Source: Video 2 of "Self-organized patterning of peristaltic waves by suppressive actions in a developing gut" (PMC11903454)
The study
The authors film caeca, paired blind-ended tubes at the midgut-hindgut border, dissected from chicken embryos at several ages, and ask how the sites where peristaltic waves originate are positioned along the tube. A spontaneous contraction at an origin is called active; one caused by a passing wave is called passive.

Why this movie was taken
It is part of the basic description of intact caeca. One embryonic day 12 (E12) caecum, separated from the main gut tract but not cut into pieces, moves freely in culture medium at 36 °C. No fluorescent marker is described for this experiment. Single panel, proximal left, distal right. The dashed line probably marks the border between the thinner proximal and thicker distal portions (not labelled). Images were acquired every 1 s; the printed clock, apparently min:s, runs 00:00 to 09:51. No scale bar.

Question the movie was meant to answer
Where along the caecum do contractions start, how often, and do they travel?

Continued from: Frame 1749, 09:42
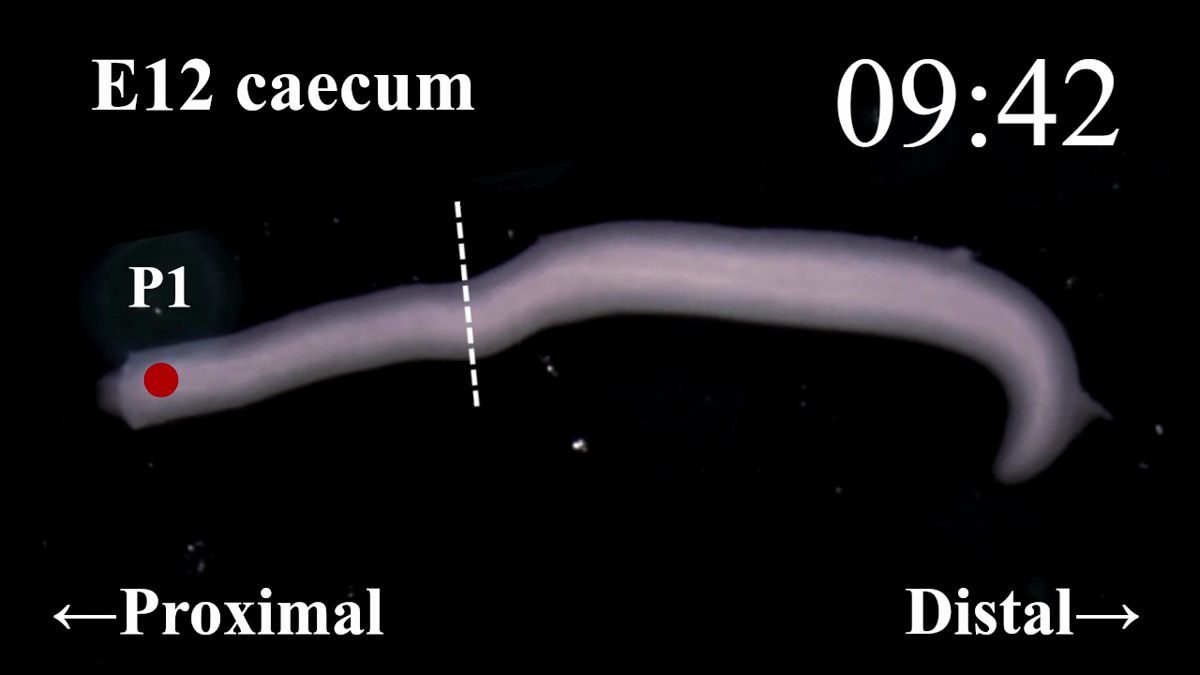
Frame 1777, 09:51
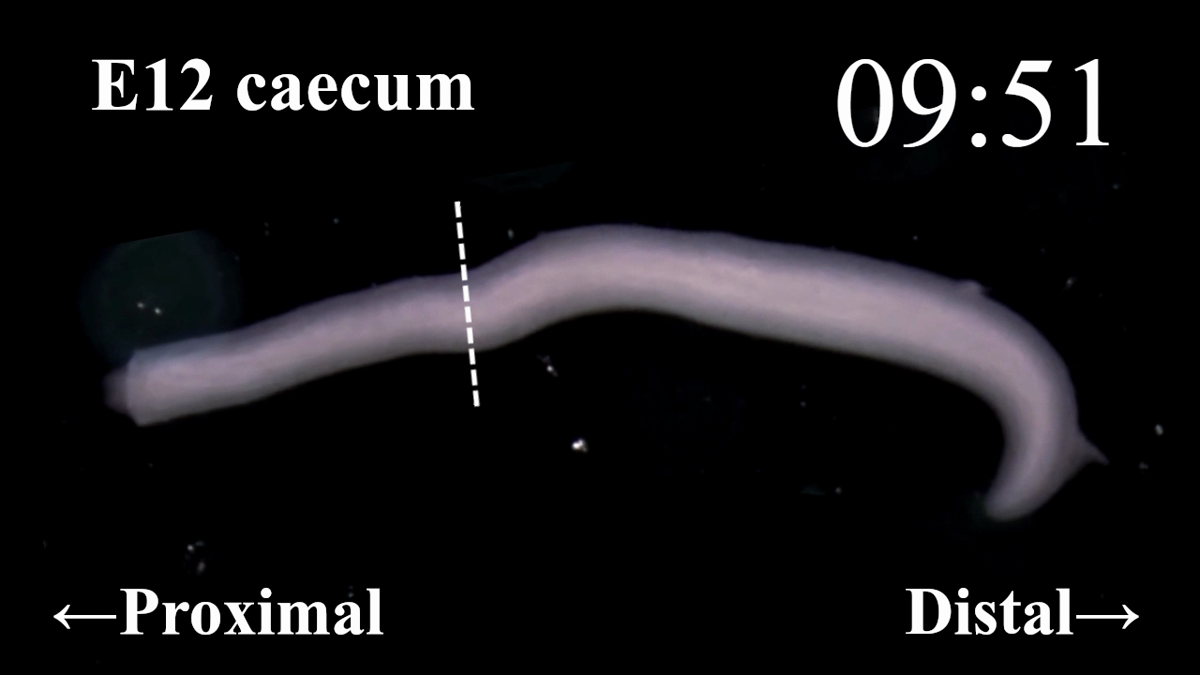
The caecum ends with its ninth P1 wave travelling into the thick distal portion. The ring moves from the bend to about a third of the way along the distal portion by 09:51 and still narrows the tube by about a tenth. The shaft swings quickly toward its hooked side as the ring passes through the bend, and the rounder, more extended bend is the ring's advance. P1 is unmarked by 09:43, and neither distal origin is flagged. The tip is carried along and shows no new contraction. The movie stops before the wave's end is known.

Overall, P1 fired nine times, D3 twice and D5 twice, all at irregular intervals. Five P1 waves crossed the border and four did not: one failed there alone, one stopped beside the D3 wave, one collided with a D5 wave, and one followed too closely behind another. Waves from D3 and D5 ran proximally as well. One went from the hook to the cut. The caecum thus behaves as one excitable tube in which several origins compete, and refractory muscle sets how far each wave goes.

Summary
The isolated caecum is one excitable muscular tube with several origins in its own wall. At each origin circular muscle tightens and a ring of constriction, narrowing the tube by about a tenth, travels away at a steady pace, roughly a quarter of the proximal tube's width per second. P1, beside the cut, fires nine times, at about 00:18, 02:20, 02:54, 04:04, 05:02, 06:10, 07:24, 07:36 and 09:20. Its first wave dies in the proximal part of the thick portion, the second and fourth reach the hook (the second only faintly), the third fades near it, and the last is still travelling at 09:51. The fifth fails at the border. D3 fires at about 05:55 and sends rings both ways, so the sixth P1 wave and the D3 wave stop on either side of the border (06:20–06:28). D5 fires at about 07:06 and its proximal wave collides with the seventh P1 wave at the border (07:41–07:42). The eighth P1 wave, following closely, slows and dies. D5 fires again at 07:54 and its wave runs the whole tube to the cut by 08:43, while D3 fires behind it at about 08:14. The distal shaft swings toward its hooked side whenever a ring passes through the bend beyond the border, whatever its direction.

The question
Contractions start at P1 near the cut, D3 along the thick portion and D5 in the hook. In just under ten minutes there are nine, two and two spontaneous firings, irregularly spaced: P1's intervals range from about 12 s to two minutes. They do travel. P1 waves run distally, D5's two traced waves run proximally, and D3 fires in both directions, though at 08:14 its proximal branch dies almost at once. Five of nine P1 waves cross the border. D3 and D5 are also activated passively when waves from other origins pass them, and P1 is activated passively by the second D5 wave at 08:43. Opposing waves do not pass through each other. In other work E12 caeca mostly carry proximal-to-distal waves, with origins scattered along the tube, and separating them from the gut changes little (PMC8874353). The authors' marks begin when a wave starts but mostly stay on for some 23–27 s, far longer than the local contraction. Very shallow waves could still be missed.

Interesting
1. How far a wave travels seems to depend on how recently the muscle ahead contracted. P1's eighth wave slowed to about two-thirds of normal pace and died behind the seventh, about 12 s ahead at the cut; D3's proximal branch at 08:14 died in muscle that D5's wave had just used; yet a wave 34 s behind another went through at full depth. A refractory period of roughly 20–30 s would fit, within the 10–60 s given for embryonic chick gut muscle (PMC9465477). Moderately sure, from one caecum. Test: trigger paired contractions at set delays with light-gated channels, with calcium imaging.

2. The border is a weak point for conduction. The fifth P1 wave failed there with nothing opposing it, and two meetings of waves ended there, yet other waves crossed it in both directions. A mismatch between slender and thick muscle may make passage marginal. Low to moderate confidence; chance position of meetings could also contribute. Test: compare coupling and muscle thickness across the border, and pace at fixed intervals from either side.

3. Distal muscle may hold tone after waves. In the quiet minute before the last firing the thick shaft is about 5% slimmer and the tube about 4% longer than at the start, with a tighter hook. Each contraction in the hook adds curl that relaxes slowly. Circular squeezing would lengthen a tube with little opposing longitudinal muscle; that layer is barely distinguishable in chick small intestine at E12.5, though present in colon (PMC12680748). Low to moderate confidence, as tilt could contribute. Test: block calcium entry with nifedipine, and stain both muscle layers in the caecum.

